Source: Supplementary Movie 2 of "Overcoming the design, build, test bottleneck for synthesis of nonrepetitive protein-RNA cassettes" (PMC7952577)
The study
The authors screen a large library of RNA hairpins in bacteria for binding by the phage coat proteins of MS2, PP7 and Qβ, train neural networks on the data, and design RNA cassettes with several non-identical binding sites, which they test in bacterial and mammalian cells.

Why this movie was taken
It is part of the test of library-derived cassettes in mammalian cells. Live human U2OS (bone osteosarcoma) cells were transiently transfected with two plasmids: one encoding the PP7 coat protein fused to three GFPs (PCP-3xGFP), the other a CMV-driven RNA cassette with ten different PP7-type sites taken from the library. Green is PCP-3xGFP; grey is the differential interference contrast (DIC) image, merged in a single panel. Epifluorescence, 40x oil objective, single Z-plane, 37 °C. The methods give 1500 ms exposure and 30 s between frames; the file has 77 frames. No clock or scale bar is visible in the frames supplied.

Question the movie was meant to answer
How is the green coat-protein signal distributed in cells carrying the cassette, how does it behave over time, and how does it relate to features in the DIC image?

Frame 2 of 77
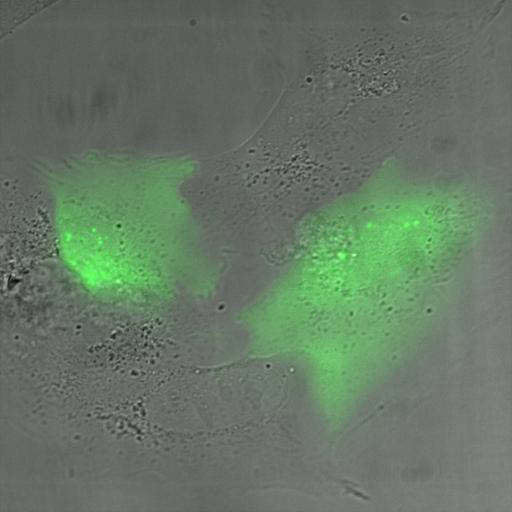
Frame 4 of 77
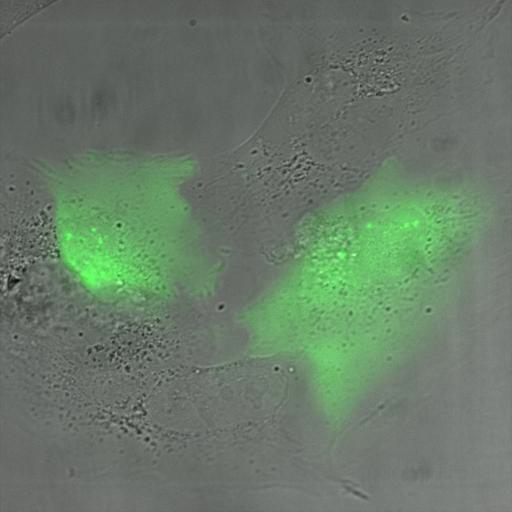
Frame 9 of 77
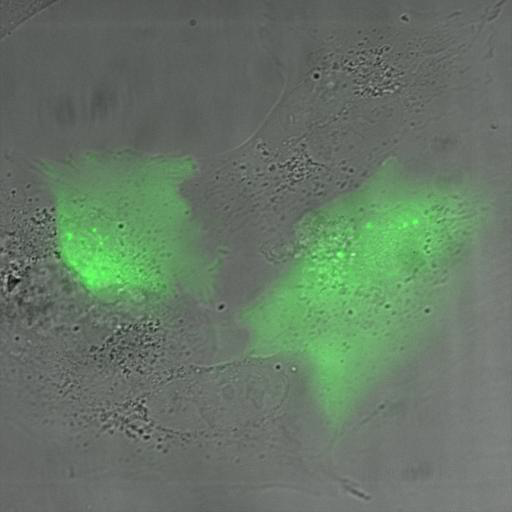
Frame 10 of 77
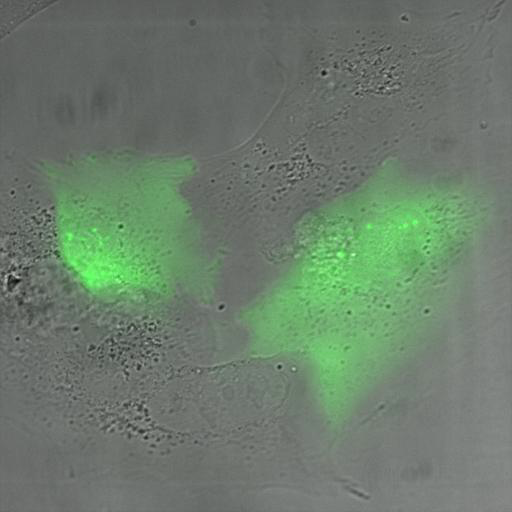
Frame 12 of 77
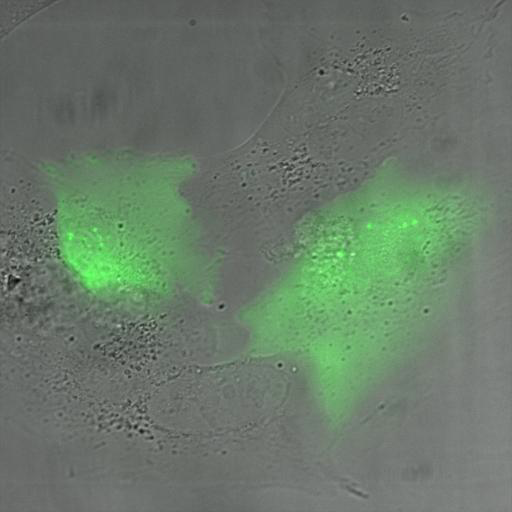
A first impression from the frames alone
The right cell's contents drift inward in a graded way: one granule creeps steadily while the puncta follow weakly in roughly the same direction. Seen: the isolated dark granule moves from near the thin margin toward the cell interior in an almost straight, nearly uniform creep over the whole movie, without the runs and pauses of dark granules in other cells. The row of puncta drifts along much the same direction, but only about a fifth as far. The large spot drifts a similarly small distance, mainly sideways. Established: motor cargo usually moves in bursts, whereas actomyosin flow or cortical contraction carries embedded objects smoothly. Inference: the cell probably has a contraction-driven flow, strongest near the withdrawing margin and weak at the centre. Much of the puncta's slow motion would then be passive, and their true confinement tighter than raw displacement suggests.

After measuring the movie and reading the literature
One side of a cell withdraws, carrying its contents
As one side of a single cell slowly withdraws, the granules near that side creep the same way together, and four glowing RNA-tag spots deeper in the cell drift a short distance much as their surroundings do.

What is missing comes first. The movie carries no actin or myosin label and no inhibitor, so the driving force is untested. A cell-wide inward flow was tested and not found: measured toward the interior from the nearest margin, 18 of 46 granule tracks move inward, with no relation to distance (rho -0.05). The motion is one-sided.

On that side it is real. The isolated granule moves 27 px over 76 frames with no step above 1.3 px and straightness 0.97, roughly 8 um at about 0.2 um/min. A mark outside the cell moved 2 px the other way and its background hardly at all. The creep quickens modestly. Fifteen other track fragments within 90 px of the right margin point the same way, within 127-180 degrees; 4 to 10 of them coexist at any sampled frame, so the number of separate granules is smaller. Deeper granules move about 1 px along that axis. Kymographs show the parallel lines.

The cell's outline explains much of this. With brightness loss corrected, the right edge withdraws 5-24 px on 9 of 10 rows, the left edge stays within 5 px on 8 of 10, and area falls 6%. Granules near the withdrawing side go with it. One row favours additional flow (granule 24 px, edge 13 px); the upper rows do not (edge 21-24 px, long tracks 6-8 px). The first reader's 'strongest near the withdrawing margin and weak at the centre' holds for this side by granule tracks. Texture correlation disagrees, giving about 9 px leftward through the interior; I could not resolve this, and some bulk or nuclear movement is likely.

The four puncta drift 5-9 px. Local puncta-free DIC texture predicts each better than zero drift or the cell-wide median, and only 1-7% of other sites match as well. Subtracting local drift cut long-lag displacement by 60-90% in the row of three and 45% in the large spot. So much of their slow motion is plausibly passive. Local vectors rest on few overlapping windows, and the residual is near tracking error.

The paper shows this field as a still and calls its puncta rapidly mobile; it does not report the drift. The biology is known. In the same cell line, peripheral caveolin vesicles ride retrograde flow while perinuclear ones do not move regularly (PMC8076160), and graded contractile flow that retracts the boundary is modelled (PMC5705165). Four other movies gave no matched test. What remains is a caution from one cell and four puncta: subtract local drift before reading RNA-spot displacement.

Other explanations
1. Distinct retrograde actomyosin flow in the margin, beyond simple withdrawal: about 15% as a separate process. For: at the isolated granule's row the edge moved 13 px left but the granule 24 px. Against: at rows 200-230 the edge moved 21-24 px while long granule tracks there moved 6-8 px left; radial test negative.
2. Bulk leftward migration or nuclear shift: contributes. For: PIV windows across the interior give a median of (-8.8,+0.4) px, and the probably nuclear region (-8.5,+1.4); centroid moves 8 px. Against as rigid translation: left edge nearly still, many deep granules nearly still. PIV and deep-granule tracks disagree, unresolved.
3. Motor transport of the granule: under 5%. No runs or pauses, about 0.2 um/min, neighbours agree.
4. Drift or focus: under 2%.
5. Granule on the cell surface rather than inside: about 10%, not excludable in one DIC plane.

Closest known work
Nearest, PMC8076160 (opened): U2OS caveolin-1 vesicles near the periphery move centrally in retrograde flow with contractile arcs; perinuclear ones show no regular movement. Same cell line and periphery/centre contrast; differs in labels, 200 s duration and no edge withdrawal in the passages read.
PMC5705165 (opened): model in which contraction gives a spatially graded centripetal flow that retracts the boundary; theory, lamellipodial actin.
PMC4714978 (opened): U2OS arc centripetal flow; about 0.25 um/min dorsal-fibre elongation, similar in size.
Left as new: only the drift match between coat-protein puncta and DIC texture, 4 puncta in 1 cell. Four searches are too few to call it unreported.

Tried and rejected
Stage drift, defocus and motor runs rejected. Cell-wide radial inflow rejected. My earlier preset axis made the isolated granule's bin non-independent; excluding it, direction still agrees. Fixed-threshold margin replaced by a bleach-corrected one. Puncta comparison with windows containing puncta replaced by puncta-free windows. PIV gradient along the axis is weaker (rho -0.33; only 56% of windows within 30 px of the margin inward), as featureless windows pull toward zero. g2, g3 and p2 tracks contain probable jumps (steps 2-5 px), which exaggerates the smoothness contrast. The large spot gained least from subtraction (7.7 to 4.2 px2). p3-granule distance grew 89.0 to 95.6 px: the granule does not head toward the puncta.

